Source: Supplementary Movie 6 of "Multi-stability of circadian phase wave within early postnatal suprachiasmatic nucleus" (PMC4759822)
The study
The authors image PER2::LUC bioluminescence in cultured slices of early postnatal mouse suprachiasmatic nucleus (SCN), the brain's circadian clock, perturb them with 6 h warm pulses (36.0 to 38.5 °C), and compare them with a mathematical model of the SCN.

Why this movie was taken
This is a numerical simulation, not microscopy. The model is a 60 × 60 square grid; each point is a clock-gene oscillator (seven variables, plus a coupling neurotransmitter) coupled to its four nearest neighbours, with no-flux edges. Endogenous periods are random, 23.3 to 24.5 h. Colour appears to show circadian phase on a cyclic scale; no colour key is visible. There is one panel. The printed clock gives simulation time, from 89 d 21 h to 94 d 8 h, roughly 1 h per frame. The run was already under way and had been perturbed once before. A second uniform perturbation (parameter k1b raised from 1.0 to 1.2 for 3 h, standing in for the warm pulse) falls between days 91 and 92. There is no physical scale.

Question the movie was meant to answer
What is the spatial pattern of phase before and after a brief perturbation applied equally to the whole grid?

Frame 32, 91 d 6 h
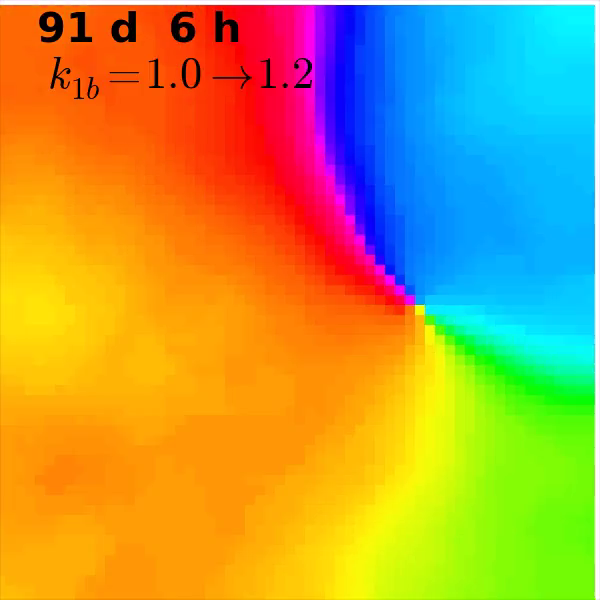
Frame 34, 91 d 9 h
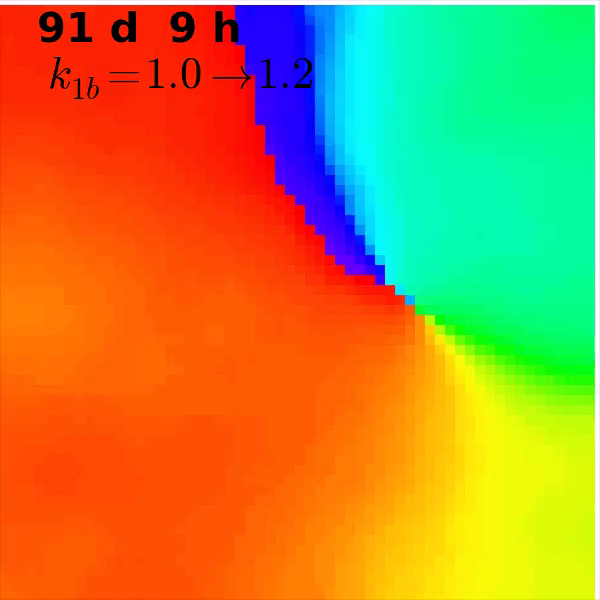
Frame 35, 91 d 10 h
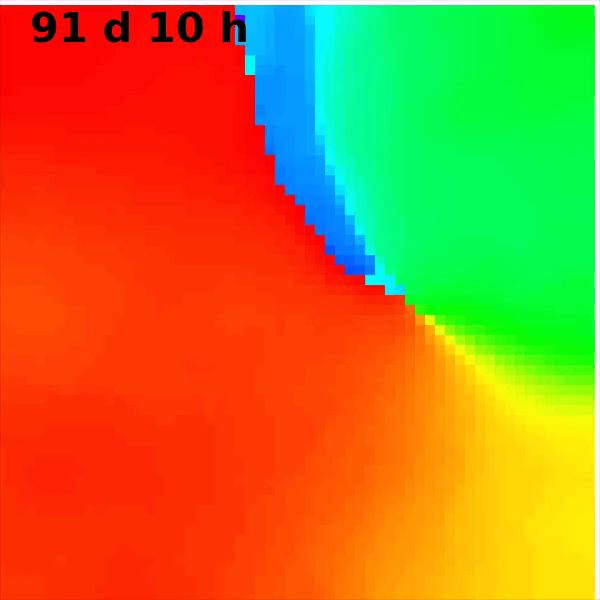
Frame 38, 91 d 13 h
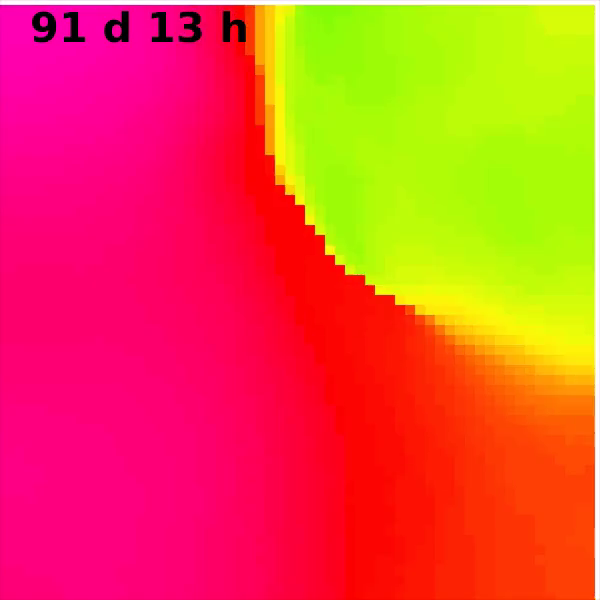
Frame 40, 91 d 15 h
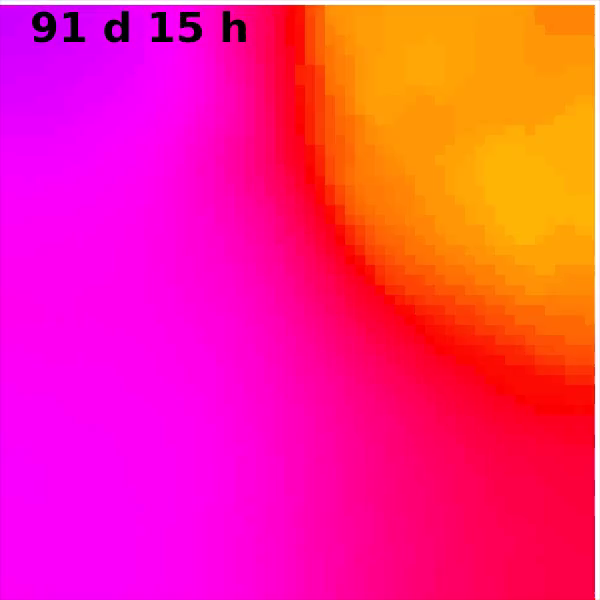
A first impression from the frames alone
The tear may be only apparent: strip cells look delayed by several hours, with a second landmark passage, rather than racing ahead. Seen in frames: strip cells had just passed the reference phase when k1b rose. At 91 d 12 h the strip's edge column is already well ahead of the rest of the strip, and at 91 d 13 h it is almost at the reference phase. Cells on the other side of the break passed that phase about 1 h earlier. Second-passage times therefore rise nearly continuously across the break: about 91 d 12 h, then about 91 d 13 h at the edge, then about 91 d 16 h deeper in the strip. Edge cells pass the landmark twice only about 7 h apart. Inference: neighbours with nearly equal states at onset should have nearly equal outcomes, and these passage times fit that. The strip may have been held or sent back near the landmark, a delay of roughly 7 to 10 h that grades on from the 5 h delay next door. It may also show a double maximum: one just before or as transcription fell, another after k1b was restored. A phase readout that counts each maximum as a full cycle would draw this as threefold speed and a sharp break. The notes describe the racing strip but not this continuity.

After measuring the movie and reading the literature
The tear is probably drawn by phase readout
In one simulated brain clock hit by a brief pulse, a strip of cells seems to race through nearly a day in eight hours and tear away from its neighbours, but its later timing fits smoothly with the cells next door, as if it had been set back 8 to 11 hours, so the tear most likely comes from how phase was drawn.

Limits first. The authors' seven variables are not published, so the distance between neighbouring cells at the break cannot be measured. One movie and one pulse carry the finding; Movie S5 cannot test it, because nearly all its cells were past the landmark at onset.

What the pixels show. At 91 d 6.5 h the drawn phase changes slope in 2,086 of 3,000 cells examined; the rest change too little to time. Until the next passage of red it is a straight line, rms 0.001 cycle, as if ruled between onset and a landmark. A cell just short of red is then stretched; a cell just past red must fit nearly a cycle into about 8 h and looks threefold fast. The break lies on the red contour at onset.

Later timing shows no break. Net shift, fitted well before and well after, steps by -0.015 to -0.042 cycle in 19 of 19 straddling pairs, like the pairs beside them. Net shift is known only modulo one cycle; continuity makes the strip delayed by 8-11 h. Two cautions: the fit begins about 18 h after onset, so coupling may have smoothed something, although the drawn step was already 0.04 or less at frame 40. And next-red times at the break are poorly measured on the left (about 1 of 20), with group medians about 2 h apart (5.4 and 7.8 h).

Mechanism, inferred. Red is probably the Per2 trough, and the pulse lowers Per2, so cells just past the trough may be pushed to a second one: a double trough, not the reader's double maximum. A low-amplitude single cell in my reconstruction does this, with troughs at 7.9-8.1 h on both sides of the landmark and no unusual state gap. Against it: the printed p = 5 resets too weakly, the coupled grid gave double troughs only near the core, model delays before the landmark exceed the movie's, and at p = 4.86 three of seven variables do move through about a full range (at lower p all seven do), though alongside their neighbours.

Source and literature. Fig. 5d already plots these shifts as one branch wrapping through half a cycle. The strip, the break and the drawing rule are not discussed. The source is the only paper I opened; a few abstracts give general cautions about phase definitions.

Verdict: the observation is there; 'only apparent tear, delayed strip' is well supported; its cause is plausible but untested. The tear is most likely a phase-drawing artefact, of modest interest.

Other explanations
1. Strip cells really run nearly a full cycle three times faster (about 7%). For: the literal hue; net shift modulo one cycle does not exclude it; in my model at p = 4.86 four of seven variables move little between troughs (0.40-0.59 of their range) but Y1, Y6 and Y7 move 1.21, 0.92 and 0.97, and at p = 4.84 and 4.80 all seven exceed their small starting cycle. Against: straight lines from onset through pulse end; at p = 4.88 all seven stay within 0.04-0.63; the state gap to the neighbour across the landmark is never unusual (0.108-0.116), so these excursions are a pulse response shared with the neighbours.
2. A real tear in state, later healed by coupling (about 8%). For: net shift is measured late. Against: the drawn step is already 0.04 or less at frame 40, about 9 h after onset, while the seam's steep step (0.16-0.21 at frames 27-32) was still present before the pulse; and smooth equations give near-equal neighbours near-equal outcomes unless they straddle a breakpoint.
3. Compression or sampling artefact (under 2%): the break is sharp, cell-aligned and lasts several frames.
4. Mere steepening of the old seam: does not explain 0.16 becoming 0.45 and then vanishing.

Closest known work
The only paper I opened is the source, PMC4759822. Same: Fig. 5d shows the continuous wrapped resetting. Left as new: only that the drawn tear in Movie S6 contradicts that curve and follows the readout.
Seen as search abstracts only, not opened: PMC5434474 (different phase definitions may contradict each other; neural oscillator, no spatial tear); PMC8687344 (Hilbert-based phase response in a fly clock model); PMC11802799 (amplitude-and-phase resetting of the mouse clock); PMC9203024 (later SCN wave paper). Checks. Type 0 resetting is established knowledge. My searches were few, so absence from print is weakly tested.

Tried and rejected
First hue sampling straddled cell borders and gave false edge values; redone in a check. Direct passage times at the break failed on the left side (about 1 of 20 usable). Calling the landmark a Per2 maximum was dropped after the colour key and Methods. Single cells at p = 5 with k1b 1.2 or 2.0, or with a longer pulse, gave type 1 resets. The coupled pinwheel at p = 5.0, 4.93 and 4.88 gave mainly type 1 resets; in the pairs listed (12 per run, of 19, 15 and 43) next-trough times differed by about 24 h while Y1/Y3 differed by 0.000-0.011 four hours after onset: trough counting can split near-identical neighbours, but this is not the movie's 7-8 h pattern. Movie S5 as a repeat was inconclusive.

